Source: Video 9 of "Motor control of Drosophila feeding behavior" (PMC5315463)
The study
The authors map the muscles and motoneurons of the adult Drosophila proboscis (the feeding organ) and use Gal4 lines to switch small groups of neurons on or off in living flies, filming how the proboscis moves.

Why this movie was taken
It tests one Gal4 line, GMR26A01, in a more restricted form. cha-Gal80 is added to block Gal4 in cholinergic neurons, with the aim of limiting expression to motoneurons. The remaining neurons express Chrimson, a channel opened by red light. One adult fly, mounted on a glass coverslip in a dark room, is seen from the side in a single panel. Flies of this genotype were raised on food with retinal and starved for 24 h. Lighting goes from control (475 nm, blue) to activation (633 nm, red) and back to control; image colour comes from this lighting, not from a fluorescent marker. The caption mentions no sugar stimulus. Recordings were made at 25 or 50 frames/s; playback speed and scale are not given.

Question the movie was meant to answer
Does the position of the proboscis, or of any part of it, differ between control and activation light, and does any difference follow the light changes?

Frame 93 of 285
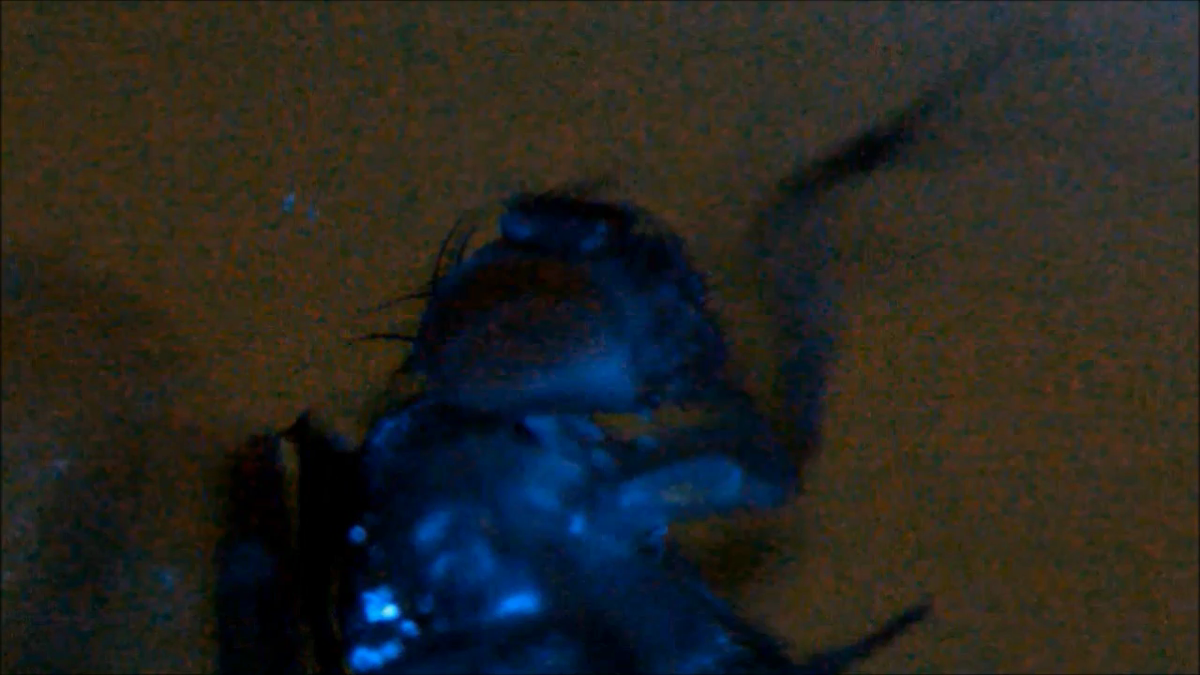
The proboscis, the fly's jointed feeding organ, appears to be at rest, folded against the underside of the head. No rostrum or haustellum projects clear of the head outline next to the eye. The long jointed process beyond the head is most likely a foreleg, since it continues from the limb segments beside the thorax.

The proboscis has three parts, the basal rostrum, the middle haustellum and the labella at the tip, and each is moved by its own muscles. Known circuitry links sugar-sensing neurons to motoneurons in the subesophageal zone, whose ordered firing lifts the rostrum, unfolds the haustellum, then extends and opens the labella; other muscles retract them. Starvation lowers the threshold for extension.

Here, Chrimson bypasses taste: with retinal bound, it should depolarise GMR26A01 neurons in red light. Fly motoneurons are glutamatergic, so cha-Gal80 should spare them while silencing Gal4 in cholinergic sensory neurons and many interneurons. A movement locked to red light would therefore point towards motoneurons, though non-cholinergic interneurons could remain.

The fly is lit mainly by the control wavelength, which drives Chrimson only weakly, so this is probably the baseline. One frame cannot show whether the posture is steady, and the labella cannot be resolved.

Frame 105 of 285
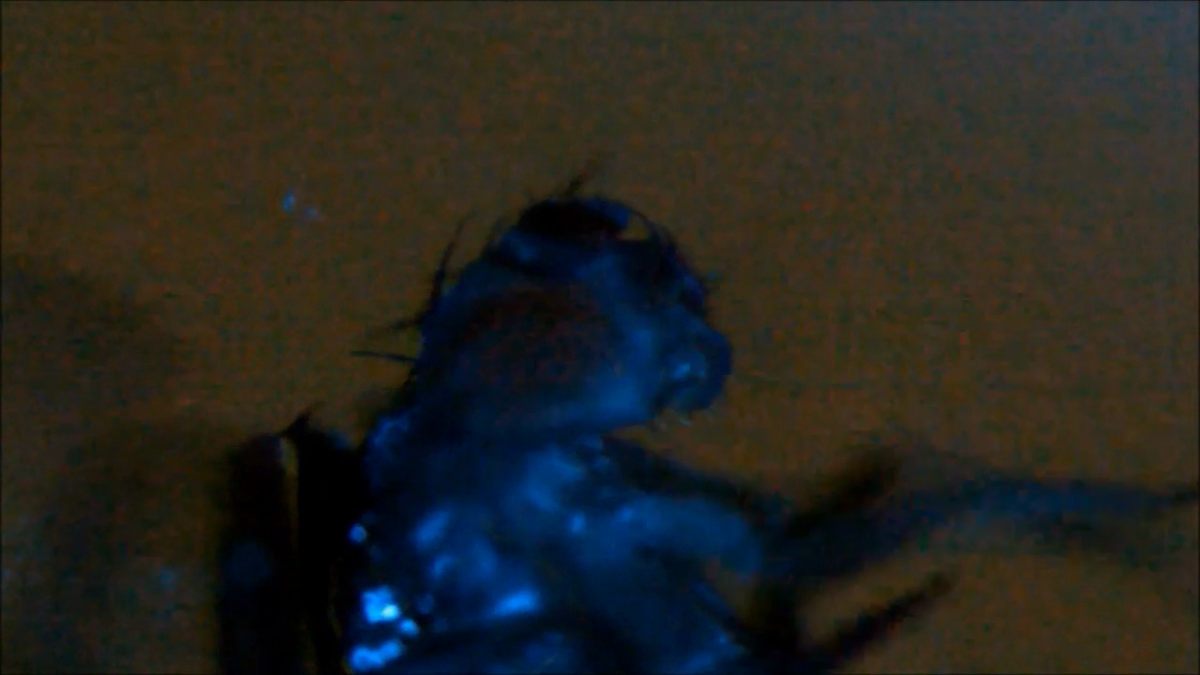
The fly is moving its forelegs vigorously while its proboscis stays folded, still in mainly control light. Two forelegs now separate beside the thorax, which confirms that the long process seen earlier was a leg. The femora shift little, while the distal segments swing repeatedly about the femur-tibia joints, towards and away from the head, and the two legs often hold different angles. This is probably spontaneous searching or struggling by a restrained fly without foothold, driven by leg motor circuits in the ventral nerve cord. It therefore gives a background of movement that does not need red light.

Late in the interval the head tilts: its crown and bristles shift together with the eye, and the gap to the thorax changes. A rounded lobe at the ventral side of the face, fringed with fine hairs, becomes clearer and is probably the folded proboscis tip. Because the whole head moved, neck muscles explain this better than rostrum lifting, though a slight proboscis movement cannot be excluded.

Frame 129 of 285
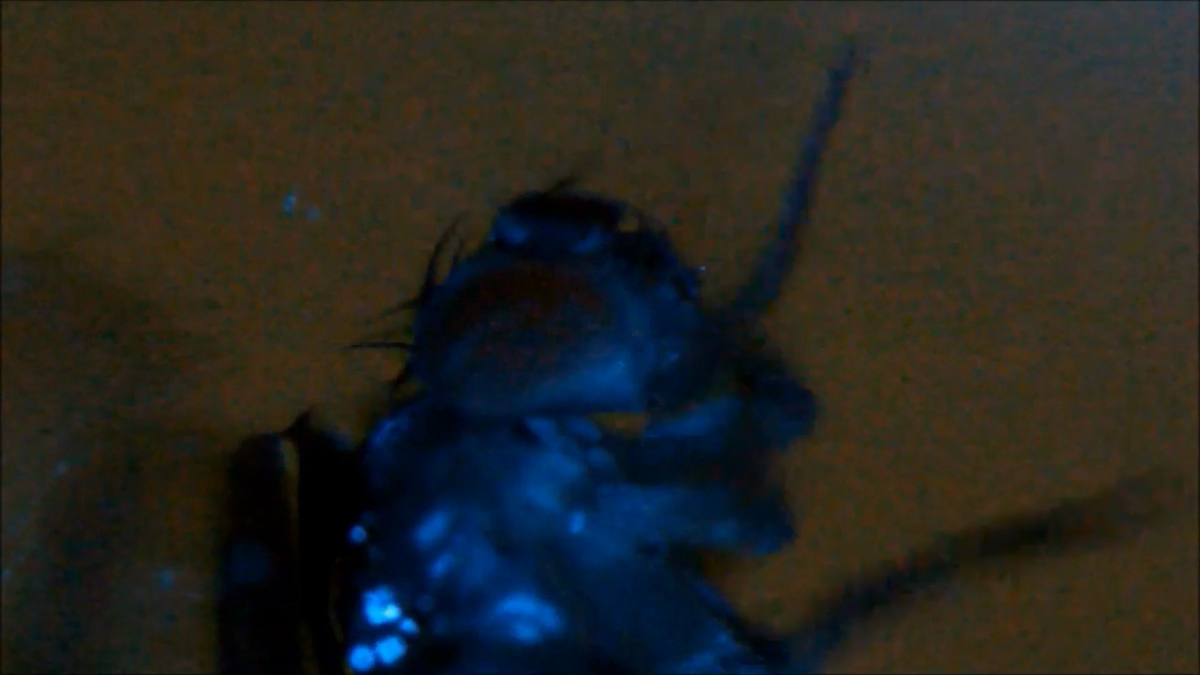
The fly's forelegs now sweep up beside the head and the head itself tilts, but the proboscis gives no sign of extending while it can be seen. The tilt grows by about 5° within three frames early in the interval, while a foreleg sweeps up against the face, and the head then returns slowly by about 9°. Neck muscles, a push from the leg, or both could do this. The rounded, hair-fringed lobe bulges into view as the head tilts, yet it keeps its place relative to the eye as one leg rises, drops back and rises again. This supports reading it as the folded proboscis carried by the head.

Late in the interval the tibia folds back until its distal end overlaps the face, then one femur lifts too, so leg movement is no longer mostly beyond the knee. This could be a grooming-like reach or continued struggling; contact and repeated wiping cannot be established. The blunt projection below the face is most likely the raised knee rather than an extended haustellum, since the limb appears to continue from it.

Lighting still looks like control, so these movements do not require red activation. With the leg masking the proboscis, its final posture cannot be scored.

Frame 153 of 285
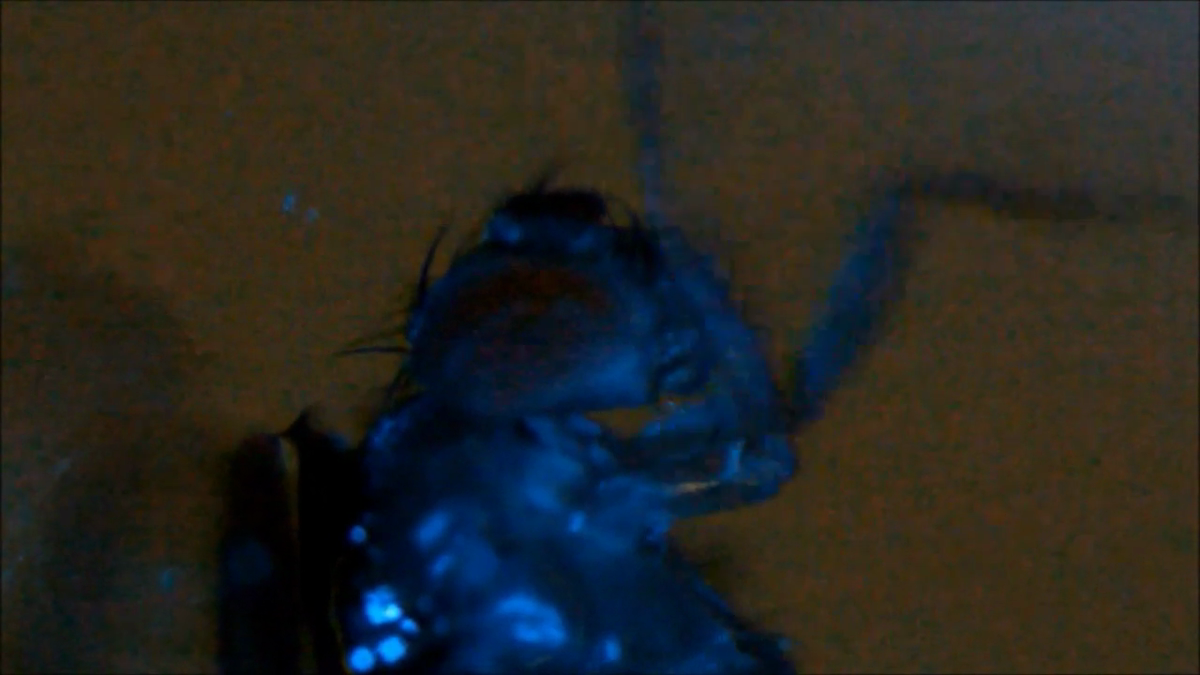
The fly's forelegs now reach up over the head, while the proboscis stays folded whenever the face is in view. The femora stay raised and the tibiae fold back along the face, carrying the tarsi up past the crown; at one point a faint leg tip even appears behind it. The legs then separate, one tibia still against the face and the other swinging outward. This resembles the foreleg sweeps of head grooming more than aimless struggling, although contact and a regular wiping rhythm are still not clear.

When a tibia briefly clears the face, both knees can be traced into their tibiae, which confirms that the blunt projection was a leg joint. Creased lobes, probably the retracted mouthparts, sit tucked beside the lower eye margin, with no rostrum or haustellum reaching into the gap.

Lighting still looks like control, so this probably reflects thoracic leg circuits at work without proboscis extension, and it extends the baseline before red light.

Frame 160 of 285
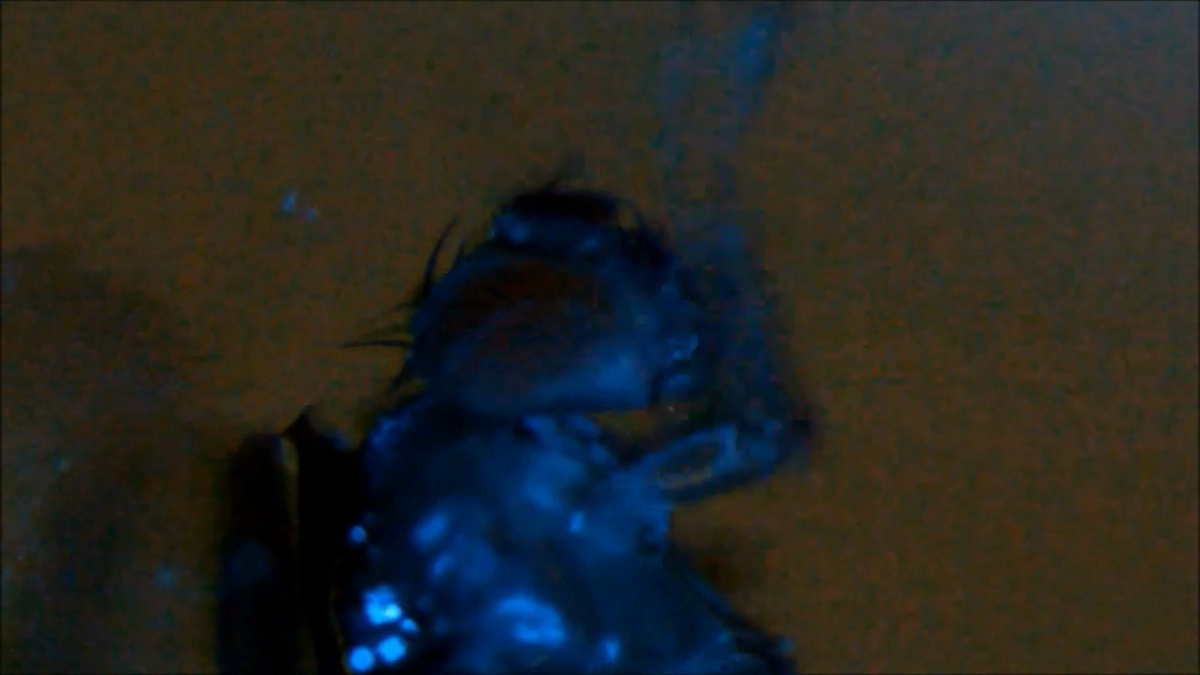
The forelegs complete a fast down-and-up cycle in front of the head while the proboscis stays folded. The tibiae first come together, then swing outward and down from the face. A distal segment next sweeps back through face level, and within a few frames a leg again reaches past the crown. The femora move far less, so the stroke comes mainly from flexion and extension at the femur-tibia joints, probably driven by alternating tibial motoneurons in the thoracic ganglia.

This return stroke supports a rhythmic, grooming-like programme. In other work, fly head grooming alternates such sweeps with leg rubbing, but one cycle without clear contact still fits struggling.

When the legs drop, the face is exposed: its creased lobes remain tucked beside the eye, and neither rostrum nor haustellum projects into the gap. Lighting still looks like control, so vigorous leg activity is not accompanied by visible proboscis extension, though small labellar movements would be missed.

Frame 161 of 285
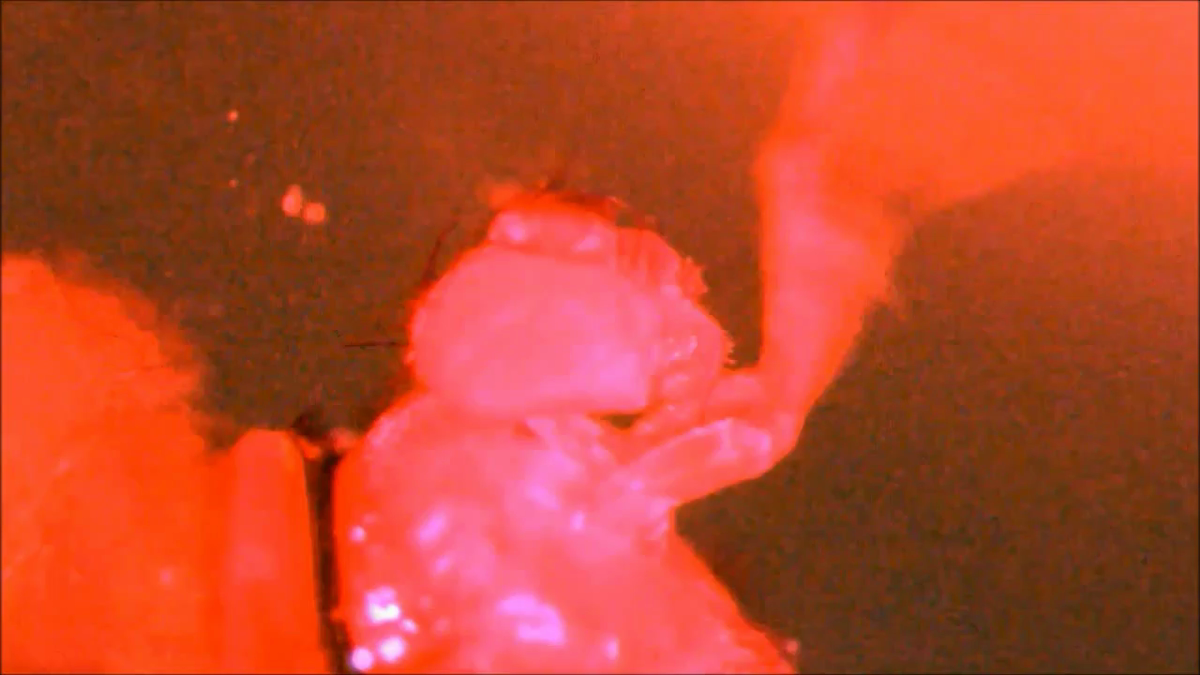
Red activation light has just come on, so Chrimson in the remaining GMR26A01 neurons should now be opening and depolarising them, but the fly shows no clear proboscis extension yet. The creased mouthpart lobes still lie against the face beside the lower eye margin. The paler lobe between them and the raised knee could be the other foreleg or part of the proboscis; because the new light exposes surfaces that were in shadow, its appearance alone is not evidence of movement.

The head and thorax hold their positions and the knee barely shifts, while the tibia now stands farther from the face. This probably continues the earlier leg cycle, although a cut at the switch cannot be excluded.

In other work, Chrimson opens within milliseconds, but motoneuron firing and muscle contraction add delay. If the frames are consecutive at 25–50 frames/s, this one falls within 20–40 ms of onset, too early to count as a lack of response.

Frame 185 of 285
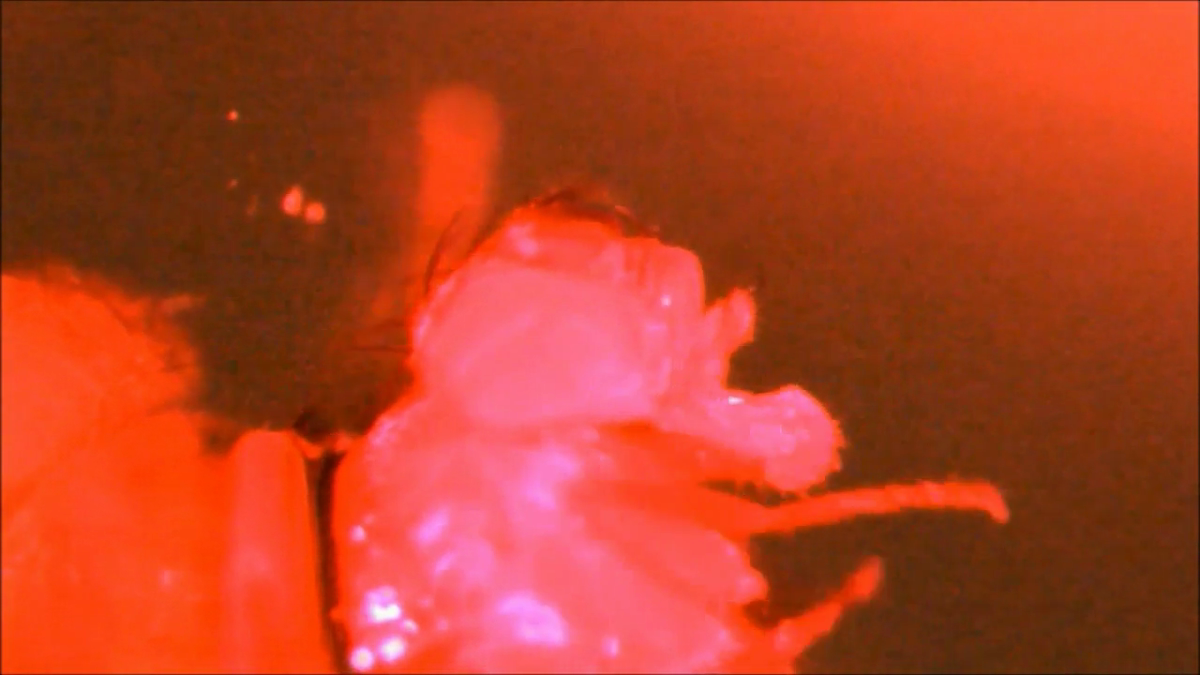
The fly is now extending its proboscis in red light, the first clear movement of this organ in the recording. Little happens for about four frames after onset. The hair-fringed lobe then bulges from the face, supporting its earlier identification as the folded proboscis tip, and stays part-way out for several frames. About 13 frames after onset (0.26–0.52 s at 25–50 frames/s without editing) it jumps out again, a small process that is probably a maxillary palp swings clear, and a stalk appears behind the labella. Last, the labella swing down, away from the palp.

The palps sit at the end of the rostrum (PMC7316511), so their emergence suggests rostrum lift. The later downward swing looks like the haustellum unfolding, although a passing foreleg could contribute. In other work, activating motoneuron 9 lifts the rostrum and also extends the haustellum, whereas motoneuron 4 extends the haustellum without moving the rostrum (PMC7316511). Palp movement therefore argues against haustellum drive alone, and Chrimson is probably exciting rostrum protractor motoneurons. Labellar opening is not evident.

The head tilts by about 7° at most, but relative to the head the labella travel roughly their own width, so the proboscis itself has moved. It stays out when the forelegs are clear, so a leg push is not needed. The forelegs drop, then keep swinging. Only retraction in control light would complete the test; a spontaneous extension remains possible.

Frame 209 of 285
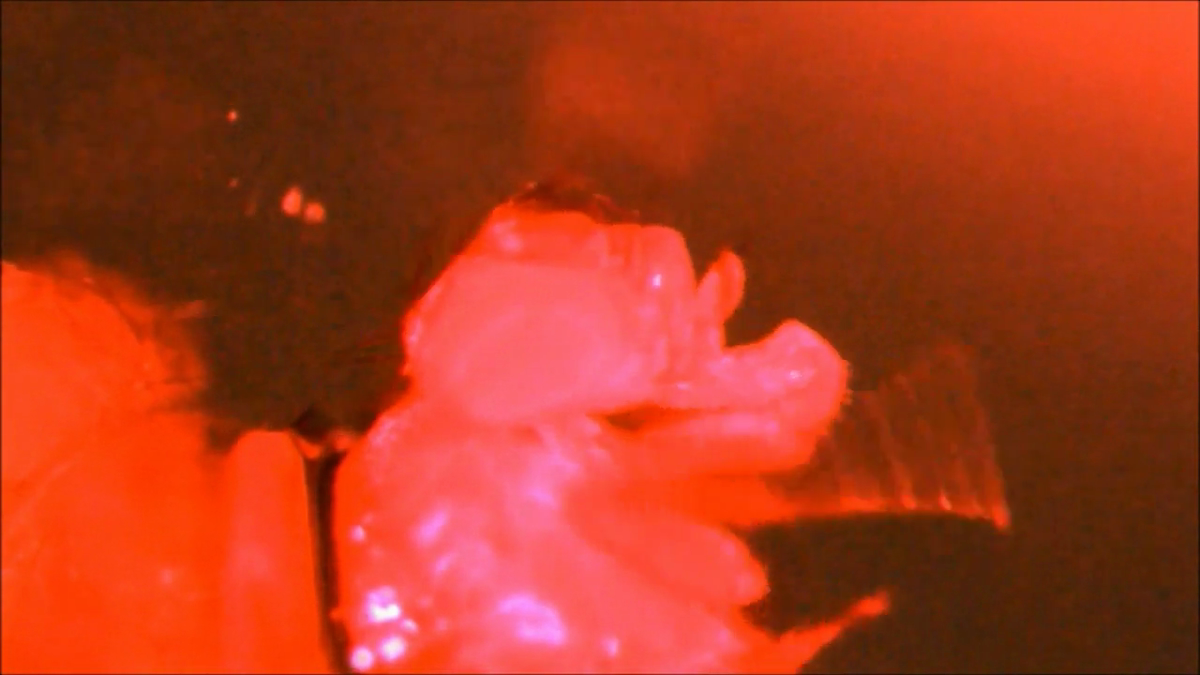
The fly is holding its proboscis out under continued red light, so the extension is sustained rather than a brief twitch. The bristled labella stay clear of the face on their short stalk each time the sweeping forelegs uncover them, with the probable maxillary palp still projecting. Steady Chrimson current is probably keeping protractor motoneurons firing, with muscle tone opposing retraction. The stalk hardly lengthens and the labella stay rounded. In the same study's wild-type fly tasting sucrose, the rostrum carries the palps well clear of the head and the haustellum straightens beyond them, so this is only part of the full feeding sequence, with no clear labellar spreading.

Both forelegs keep cycling up past the crown and down in front of the mouthparts, fast enough to smear within an exposure. They did this before red light, so it is probably independent thoracic leg activity.

The labella rise and dip by part of their width while the legs pass, and they tip upward again at the end. The head turns only about 1° in those last frames, too little to explain the tipping, so the haustellum is bending on the rostrum. A raised leg lying beneath the proboscis could be pushing it; a change in haustellum muscle tone is the alternative. The pale lobe below the labella is probably that leg's knee, not an opened labellum.

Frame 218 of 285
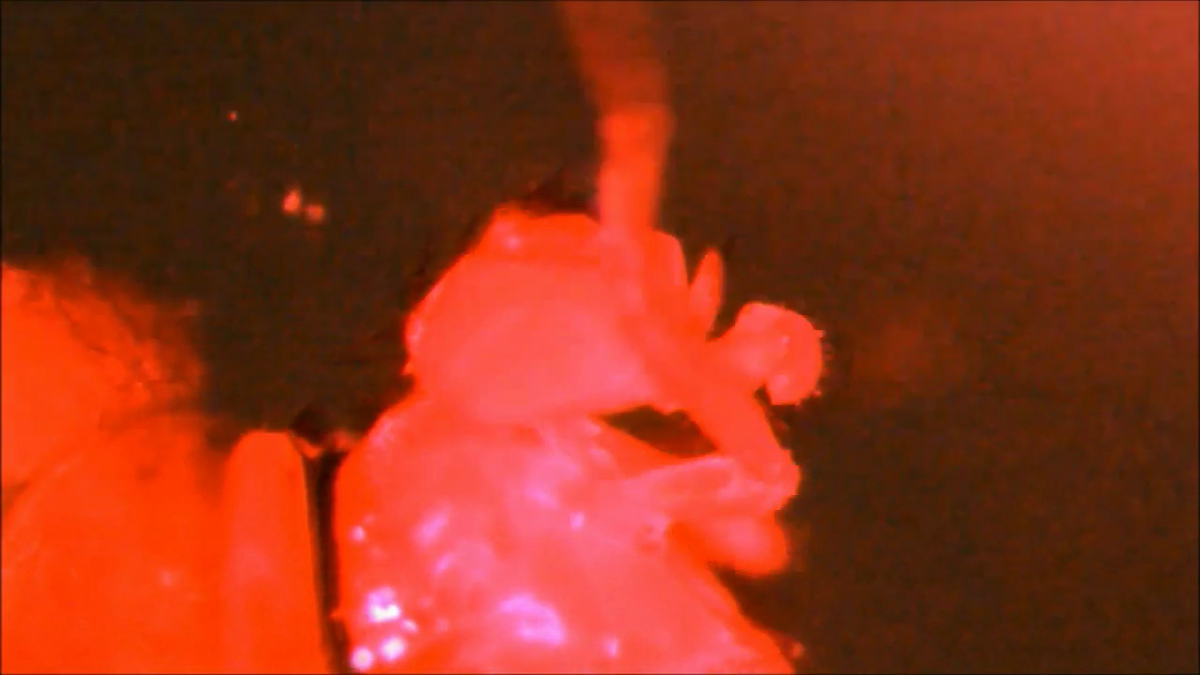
The fly keeps its proboscis extended in red light through another full foreleg cycle, which strengthens the case for a maintained motor output, but the posture is not fixed. As the forelegs sweep up past the mouthparts, the labella swing up towards the palp by about a third of their width within one frame, and the probable maxillary palp moves back nearer the face. The head does not turn with them, so this bending is within the proboscis. A passing leg may have knocked it, or haustellum extensor tone may have dropped.

The legs then swing down and outward and fold back over the face, yet the labella return to view on their stalk, slightly closer to the face. When a tibia covers them, bristle tips still show beyond it. This is a partial flexion, not retraction.

The lobe below the labella moves away with the leg, confirming it as a knee. A clear gap then opens beneath the labella while they stay raised, so a leg pushing from below is not needed to hold them out; protractor muscles, probably driven by Chrimson-activated motoneurons, explain this better. The labella stay rounded and closed-looking, without clear spreading.

Red illumination dims in the last frame, possibly as the light begins to switch, so what the proboscis does next is the key test.

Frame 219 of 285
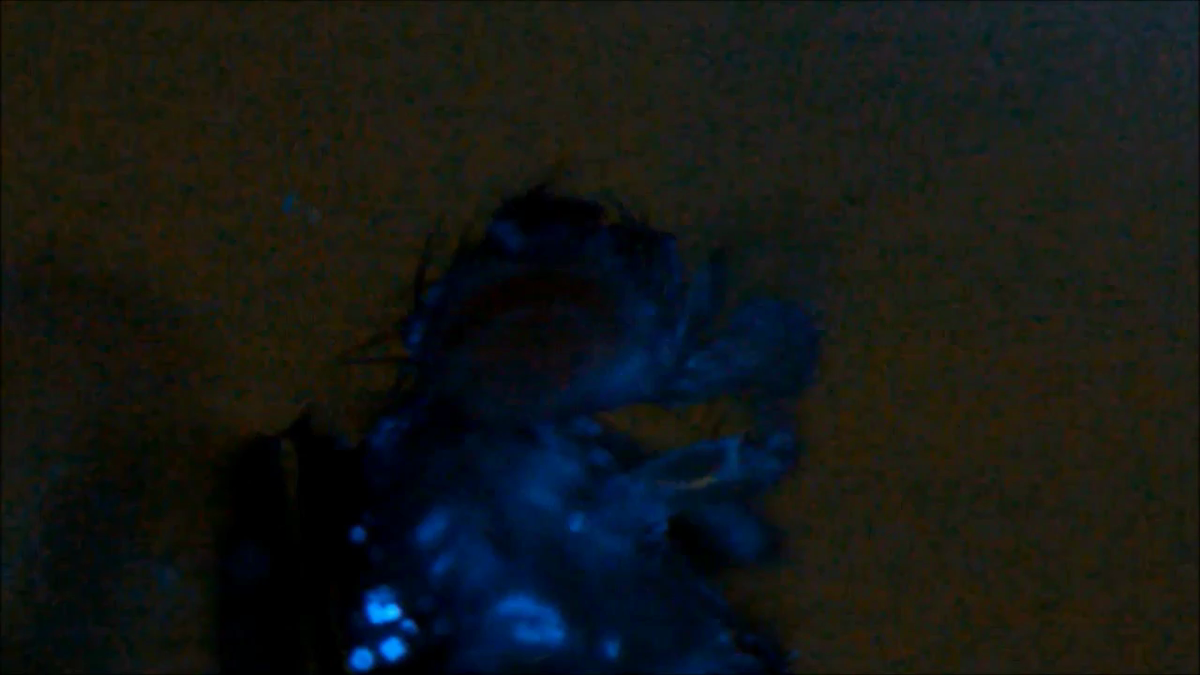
Activation light has just given way to control light, so the drive that opened Chrimson is largely gone, but the fly's proboscis has not yet retracted. The labella still stand clear of the face in almost the same place, joined to it by the stalk, with the probable maxillary palp beside them and the gap beneath still open. Head and knee also keep their positions, so this is the same posture carried across the switch.

This is expected if the frames are consecutive. In other work, Chrimson takes some tens of milliseconds to close, and motoneuron firing and muscle tension must then decay before retractor muscles or elastic recoil can fold the organ. One frame therefore does not show that extension outlasts the stimulus. The tibia that crossed the face is no longer clear, but the dim light prevents scoring that as leg movement. The following frames will show whether retraction follows the light.

